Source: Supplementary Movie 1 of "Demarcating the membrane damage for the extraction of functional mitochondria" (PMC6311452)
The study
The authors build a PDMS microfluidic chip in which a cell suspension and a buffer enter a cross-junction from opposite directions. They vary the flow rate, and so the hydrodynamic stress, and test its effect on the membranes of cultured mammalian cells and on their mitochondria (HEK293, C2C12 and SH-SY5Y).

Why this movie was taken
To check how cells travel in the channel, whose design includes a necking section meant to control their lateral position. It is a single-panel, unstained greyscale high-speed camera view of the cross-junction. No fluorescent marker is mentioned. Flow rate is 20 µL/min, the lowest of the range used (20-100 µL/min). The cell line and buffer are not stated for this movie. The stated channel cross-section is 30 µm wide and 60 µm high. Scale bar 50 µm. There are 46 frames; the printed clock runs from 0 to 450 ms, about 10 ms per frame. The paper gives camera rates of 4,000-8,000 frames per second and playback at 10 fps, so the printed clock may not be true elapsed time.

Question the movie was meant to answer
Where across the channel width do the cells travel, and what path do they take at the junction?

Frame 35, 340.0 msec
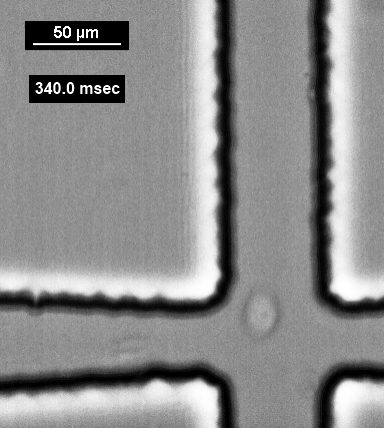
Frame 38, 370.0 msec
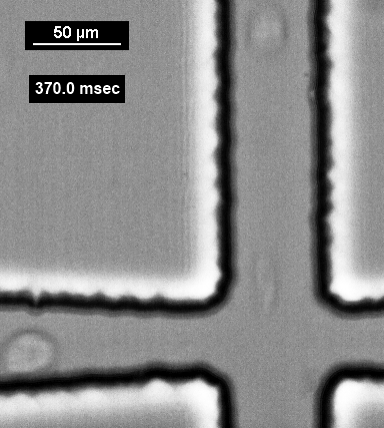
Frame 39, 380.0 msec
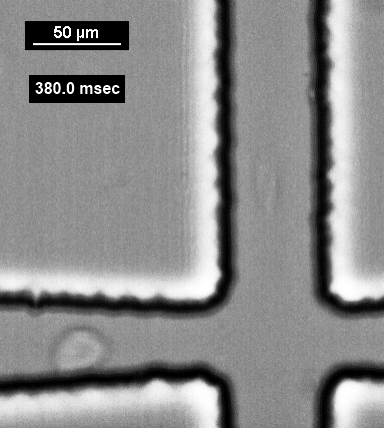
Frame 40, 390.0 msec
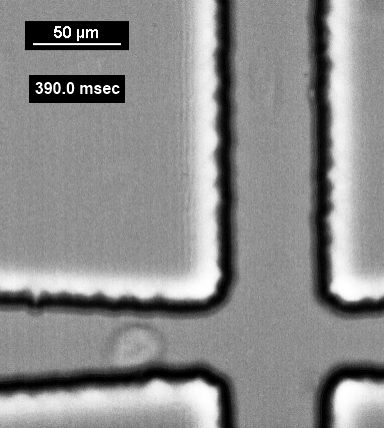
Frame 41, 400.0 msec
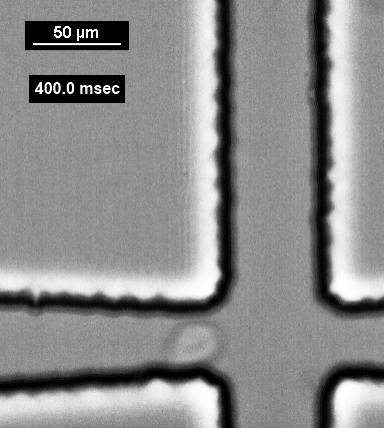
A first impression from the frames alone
The second faint body seems to draw out far more than any distinct cell: a possible leaky or cortex-poor ghost. Seen: its streaked outline is roughly 20 µm long in the inlet (frames 33-35), about 28 µm in the turn (37) and nearer 38 µm at the outlet mouth (38), while it narrows. Motion blur of about a fifth of a step should supply only about 6-10 µm at each stage, so real lengthening may remain. The first faint body, on the same route, stays near 22-23 µm in frames 30-31, and the distinct cells lengthen little beyond blur. Established: cortical actin and cytoplasm resist fast deformation. Inference: this may be a permeabilised or fragmented cell that was soft before it met the strongest stress, so damage could begin upstream. The edges are very faint and streaks of a defocused body also follow its motion, so confidence is low to moderate. It weakens the earlier leaning toward blur alone.

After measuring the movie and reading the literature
Faint body is already elongated before the junction
One very faint body in the chip is about twice as long as it is wide in every frame measured, but most of that length is there before the junction, so the movie cannot show that it is drawn out far or that it is a leaky cell.

Untested first: the movie carries no marker of leakage or stiffness, so neither the leaky-cell idea nor any other identity can be checked here. Rigid beads were not filmed.

Cells pushed through a cross-junction are stretched where two streams meet. The first reader suggested that a very faint streaked body is drawn from about 20 to 38 µm there, far more than clear cells, and may be a leaky cell with a poor cortex.

The body is real, visible in frames 33-40 and moving with the flow. It is unusually long. I fitted a rimmed ellipse blurred by 0.19 of each step, a value taken from a tiny speck. In 7 of 7 fitted frames the body is about 26-35 by 12-15 µm, aspect ratio 2.2-2.8. Clear cells D, E and F give 1.06-1.41. All five clear cells, dimmed to match, give 1.02-1.45 in 15 of 15 fits. Simulated round bodies give at most 1.12, and a simulated defocused sphere at most 1.04. Blur, faintness and simple defocus do not make a round body look like this.

The large drawing-out fails. In 3 of 3 fitted inlet frames a 20 µm length fits clearly worse than the best, and the raw inlet envelope is already 27-30 µm. The fit can tell 20 from 34 µm: 8 of 8 injected ellipses came back within about 3 µm.

A smaller change stays open, and some evidence favours it. Fixed-length fits prefer 28 and 24 µm in frames 34-35, 36 in frame 36, 28 in frame 37 and 32-36 in frames 38-40, and no single length suits all. Edge stripes also lengthen at frames 37-38. Lengthening of perhaps 20-25% is possible, but the dip at frame 37, where rounder fits also exist, shows that model error is of similar size. The edges stay 12.5-15 µm apart.

The cause is open. The inlet tilt would suit a soft body in shear (inference), but debris or a slowly turning flat fragment would do as well. The second pale body is near round in 3 of 3 fitted frames, and changes appearance strongly on entering the junction.

The paper cites the movie for lateral focusing only; figures 1, 2 and 6 show no such body. Supplementary Fig. S5 could not be displayed. That dying cells deform more is known (PMC10280138). What remains is one elongated faint object.

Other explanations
These overlap; the probabilities do not sum to one.
1) Soft leaky or cortex-poor ghost, already stretched by inlet shear. For: tilt of 9-13 degrees in 3 of 3 fitted inlet frames with the leading tip towards the centreline, the sense expected in shear (inference); low contrast would suit cytosol loss; possible 20-25% growth; cells are usually swollen in hypotonic buffer. Against: no marker; the aspect ratio does not relax in the two outlet frames f39-40; the other faint body is near round in 3 of 3 frames. 0.25.
2) Stiff or flattened debris, or a disc turning between views. For: elongated throughout. The first faint body shows two short stripes in f26-29 and a disc at f30, so orientation or focus changes appearance here. Against: slight growth in a check. 0.35.
3) Blur or defocus of a round body alone. For: body C's along-flow width goes from 10.7 to 21.8 px. Against: checks. The defocus model is simple (weak phase sphere, assumed optics, no wall or oblique light). 0.08.
4) Two small bodies travelling together. The uneven inner streaks allow it; not tested. 0.15.
5) Splice or codec artefact. Against: steps follow the flow, no duplicate frames. Below 0.02.

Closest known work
Nearest opened: PMC10280138. Dying cells, with death induced, are softer and more deformed in shear-flow cytometry (deformability 0.033-0.035 against 0.013). Same: damaged cells can look longer in a channel. Differs: populations with known state; here one unidentified body.
PMC8471242 (opened): review; cytochalasin D raises leukaemia-cell deformability in cross-flow, entry position alters deformation, CHO injury near 250 Pa. Same device class; identified cells.
PMC12716234 (opened): vesicles in channels; low contrast and poor edges corrupt contours. Same caution; pure lipid vesicles.
PMC7281218 (abstract only): hydrodynamic stretching of single cells.
Left as new: only that one faint body is elongated upstream in this movie. Nine searches found no such report.

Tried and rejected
Not possible here: leakage marker, permeabilised cells, real rigid or defocused beads, a second movie. Energy-weighted moments: biased by blur, wrong orientations even for distinct cells. Envelope on dimmed cells: outliers to 48 µm, replaced by blurred-ellipse fits. Early fits at f34-35 and f37 locked onto part of the body; refitted from larger starts, and f35 still has alternatives of 30.3 and 34.2 µm. Noise refits used three blank patches only. Cells A and B were fitted only after dimming, small body C not at all, and the first faint body not in the inlet. My first report called the length near-constant; the fixed-length profile did not support that strongly, so I narrowed it.

